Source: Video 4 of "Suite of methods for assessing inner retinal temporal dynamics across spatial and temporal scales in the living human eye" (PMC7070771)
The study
The authors use adaptive optics optical coherence tomography (AO-OCT), without any label, to image inner retinal layers and single cells in two living people, and measure how they change over seconds, minutes and a year.

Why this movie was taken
It is part of the slow (one-year) study. It shows one retinal patch, 12 deg temporal to the fovea, in subject S2 (age 50 at first imaging, treated for ocular hypertension, otherwise normal). It is not a continuous recording: it alternates between two sets of registered images, labelled Baseline (a-d) and 1 year later (e-h), taken 364 days apart. Brightness is reflected light. Panels, left to right, are face-on views: 5 µm vitreal of the inner limiting membrane, where macrophage-like cells lie; nerve fiber layer, with nerve fiber bundles; ganglion cell layer, with somas and vessels; magnified view of the red box. Scale bars 100 µm, and 50 µm in the magnified panel.

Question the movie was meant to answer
What, if anything, differs between the two time points in each layer, down to single cells?

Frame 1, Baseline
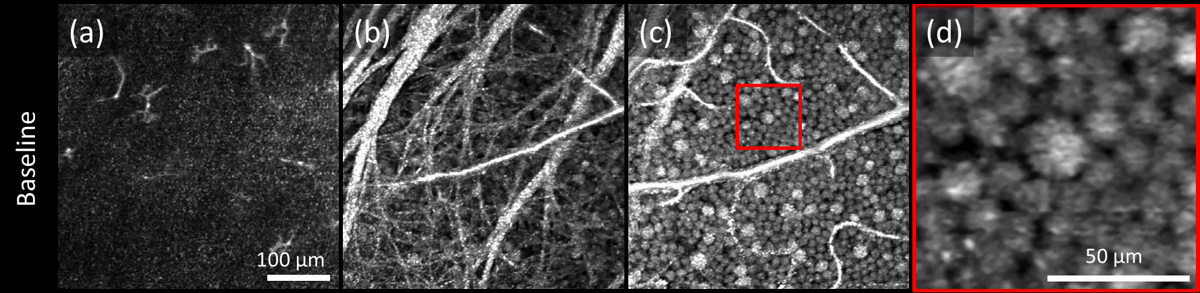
This is the inner retina of a living eye, where ganglion cells collect the retina's processed signals and send them along axons to the optic nerve. At baseline the tissue looks well populated. Ganglion-layer somas form a close-packed mosaic, most about 10-13 µm across, with scattered larger, brighter ones. The large soma at the centre of the magnified region spans nearly 20 µm; from other work, such cells are probably parasol ganglion cells and the smaller ones mostly midget cells, with some displaced amacrine cells. Their axons gather into thick, obliquely running bundles, with finer strands crossing between them. A vessel and its thinner branches supply both layers; one branch looks broken and speckled, perhaps because it leaves the imaged depth or carries intermittent flow.

Above the inner limiting membrane lie a few macrophage-like cells, sparse and unevenly spread. Several extend branched processes, a shape usually linked to surveillance, though form alone cannot prove their activity.

Mature neurons do not divide, so somas and bundles should persist for a year unless cells die, while immune cells can move or reshape. Ocular hypertension raises the risk of ganglion cell loss, making this mosaic the reference for detecting it. One time point cannot show change.

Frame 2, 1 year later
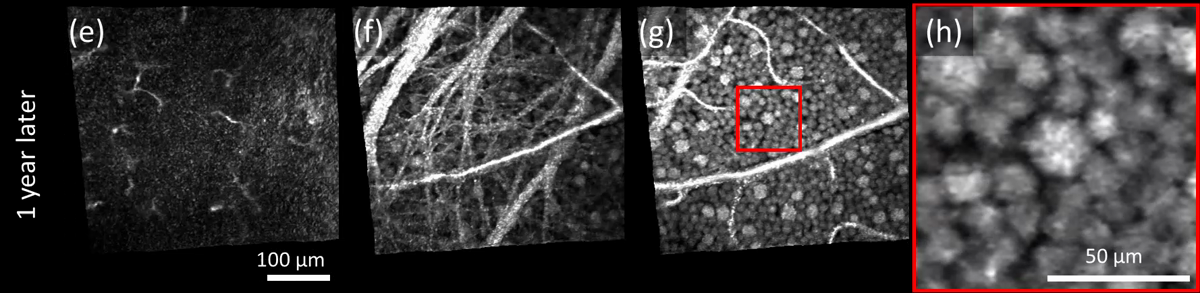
Over a year the neurons stayed put while the immune cells rearranged. Ganglion-layer somas line up with their earlier positions to within about 2 µm across the shared area: the large central cell keeps its size, its contrast with its surroundings and most of its neighbours, and the bright pair beside the speckled vessel branch is still there. Axon bundles, their fine cross-strands and the vessel branch points also persist, and no soma-sized void has opened, so this patch shows no obvious cell loss despite the ocular hypertension. A few deaths could still escape: healthy eyes lose only about 0.1% of ganglion-layer somas a year (PMC13557187), under one cell in a patch this size. Dimmer somas near the lower edge probably reflect signal rather than disease, since their pattern holds.

The speckled branch looks speckled again along the same path, which favours a lasting feature such as its depth or fine calibre over a chance pause in flow.

Above the limiting membrane, the macrophage-like cells occupy mostly new positions and remain sparse. Their shapes differ too, but the same patch filmed over 13 minutes shows such cells reshaping their processes within minutes, so position is the stronger sign of change. They probably migrated or were replaced; two snapshots cannot say which, or how fast.

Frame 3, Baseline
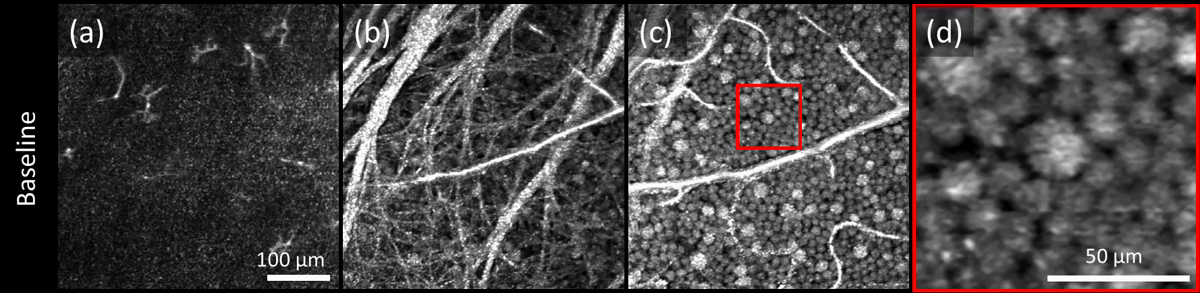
The tissue has not reverted. The movie is showing the baseline set again, so macrophage-like cells did not move back and no new time has passed. This second comparison strengthens the case for a stable neuronal mosaic: below the main vessel, the bright soma pair, the large soma across the speckled branch and most smaller neighbours match in position. What differs is how strongly they scatter light, and this goes by neighbourhood. One soma below the pair is nearly twice as bright at baseline as a year later, but the tissue around it is also about 1.5 times as bright, so most of its difference is shared and probably reflects how much light was collected there. Another soma above the vessel looks patchier, probably from small differences in imaged depth or averaging, though altered cell contents cannot be excluded. A very bright soma near the lower edge lies outside the later patch, so its absence there is not evidence of death.

The speckled branch continues at baseline past where the later patch ends, following the same course where both cover it. One branched macrophage-like cell lies close to a later one; it may be the same cell reshaped, or coincidence.

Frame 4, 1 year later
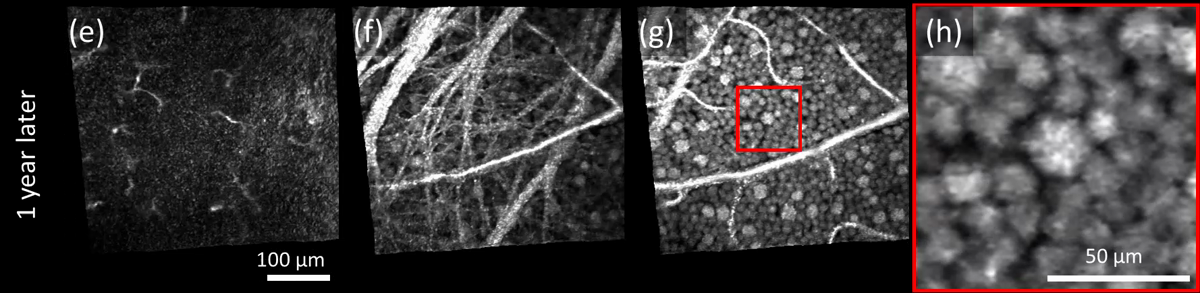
This is the same one-year set again, so no further biology has elapsed, but the comparison sharpens two points. Below the main vessel, somas keep their positions but dim together, by about a quarter: the bright pair, the cell beneath it and their smaller neighbours all scatter less. Above the vessel, somas around the magnified region are instead about a quarter to a third brighter, and the central large cell looks crisper. The change fades smoothly outward from there without respecting cells or vessels, and the axon bundles above share it. That is hard to explain by neurons changing their contents and fits an uneven return of light, so dimness here is a poor sign of illness or death.

The small hooked vessel branch rejoins the main vessel at the same place, so the local vascular layout has held. Above the limiting membrane, the three branched cells nearest the upper edge at baseline have no clear counterparts, while other cells occupy the middle and lower patch. In living human eyes such cells are reported to move in bursts averaging about 0.2 µm/min within a fairly confined area (PMC11377362), far faster than yearly sampling can follow, so their paths remain unknown.

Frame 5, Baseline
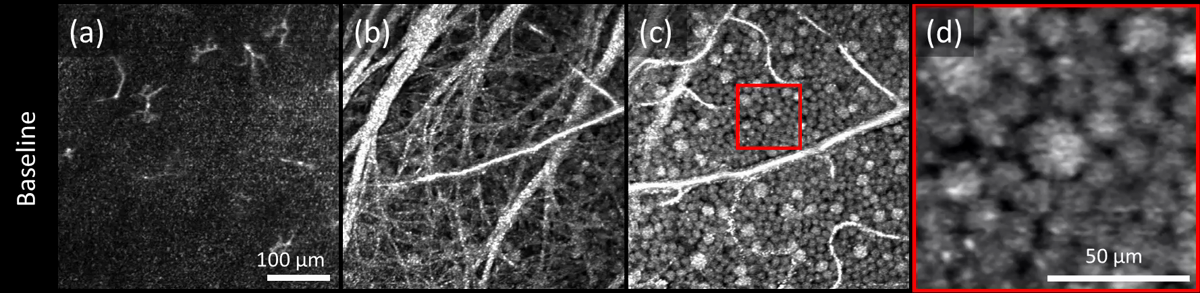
No new time has passed, since this is the baseline set again, and the ganglion cells and vessels still match the later set. The wider baseline patch shows where the speckled branch goes: below the bright soma pair it curves sideways, reaches a large bright soma, and a similar speckled segment then turns away toward the lower edge. It does not visibly join the winding vessel nearby. It is probably a fine capillary, but its far connection lies outside the imaged patch or depth. Its course holds over the year where both sets cover it.

The rough band crossing the ganglion layer beside the first side branches lines up with a thick axon bundle above, so it is probably the underside of that bundle; the smoother, branching tube it meets near the upper edge is a vessel. The band can be followed further at baseline mainly because the later patch is cut off there, so this is no sign of axon loss, and the bundle itself persists.

One branched upper macrophage-like cell has a later neighbour roughly 20 µm away and could be the same cell reshaped.

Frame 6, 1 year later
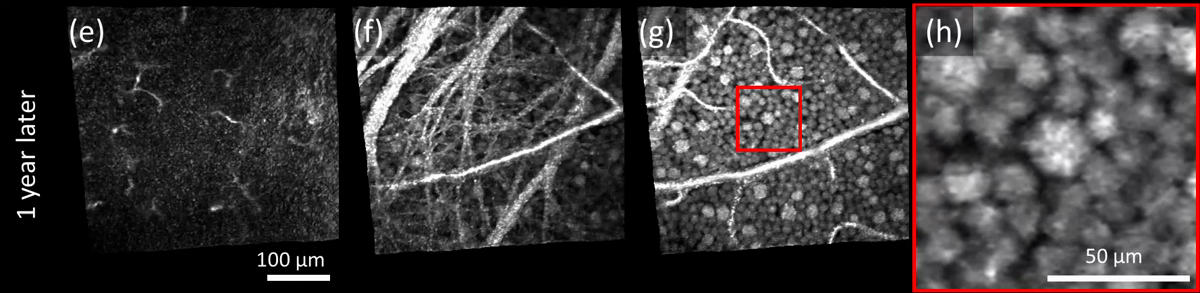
No new time has passed, and the ganglion cell mosaic again keeps its arrangement. Above the main vessel, the cluster of large bright cells and the paired somas next to it keep their spacing to within a fraction of a cell width, with no obvious gap, as expected of non-dividing neurons without appreciable loss.

Brightness differences run both ways, but mostly by region: cells below the vessel are dimmer, while those around the magnified region are brighter. The small neighbour beside the central large soma looks striking a year later, yet most of its gain is shared by the cells around it and the remainder is within the spread among them. It gives no evidence of altered contents, and the regional pattern argues against a general decline.

The straight branch feeding the main vessel's far end shows a gap in the nerve fiber layer at baseline but runs as a fainter, nearly unbroken line later. Its middle stretch lies among the somas at both times, so it probably dips between layers and was sampled slightly differently rather than remodelled.

Macrophage-like cells remain sparse and differently arranged.

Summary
Ganglion cells gather the retina's processed signals and send them through axon bundles toward the optic nerve, while vessels nourish both layers and sparse macrophage-like cells lie on the vitreal side of the limiting membrane. The movie holds only two biological times, Baseline and 1 year later (364 days); every alternation after that repeats the same comparison.

Across that year the neuronal framework held. Somas in the shared area keep their positions to within about 2 µm, including the large cell, nearly 20 µm across and probably a parasol cell, at the centre of the magnified region. Axon bundles, most traceable cross-strands and vessel branch points also persist, as expected of non-dividing neurons without appreciable loss. The macrophage-like cells changed: at baseline, most clear cells in the shared area are branched and lie in its upper part, whereas a year later they are spread through the middle and lower patch too, as compact or slender cells with a few branched ones. They may have moved, reshaped or been replaced.

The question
The movie answers it partly. Any Baseline and 1 year later pair shows the contrast. Macrophage-like cells differ clearly in position and shape (a versus e), although one or two could be the same cells. Nerve fiber bundles (b, f) and the ganglion cell mosaic and vessels (c, g) keep their layout, and nearly all resolvable somas in the magnified region match (d, h). What differs there is mainly brightness, which changes smoothly across the patch, and how much of a vessel appears. I saw no obvious soma loss and no soma-sized void; the paper's companion one-year movie of another patch does show a dark void at the later time, so one that size would have stood out. Single losses could still hide, since healthy eyes lose about 0.1% of somas a year (PMC13557187). The patches only partly overlap, and two times give no rates or causes.

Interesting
First, the macrophage-like cells look less branched a year later. The paper's 13-minute movie of this same patch at baseline shows the same cells redrawing their processes within minutes while staying near their places, so one snapshot of branching says little about activity or a new population. The new positions are the firmer finding. Weekly imaging, with minute-scale series each time, would separate slow movement from replacement.

Second, somas change brightness by region: about a quarter to a third brighter around the magnified region, and progressively dimmer outward and below the main vessel. The nerve fiber layer shares the pattern, so uneven light return is much likelier than cell biology, and no soma, including the central cell's small neighbour, clearly stands out. Repeated same-day volumes would set the limit for detecting a real change in cell contents.

Third, one fine vessel branch is speckled at both times along the same path. It is probably a narrow capillary with sparse passing blood cells, or one skirting the imaged depth; I am moderately confident that the feature is lasting. Fast imaging of flow along it, with depth tracing, would distinguish these.

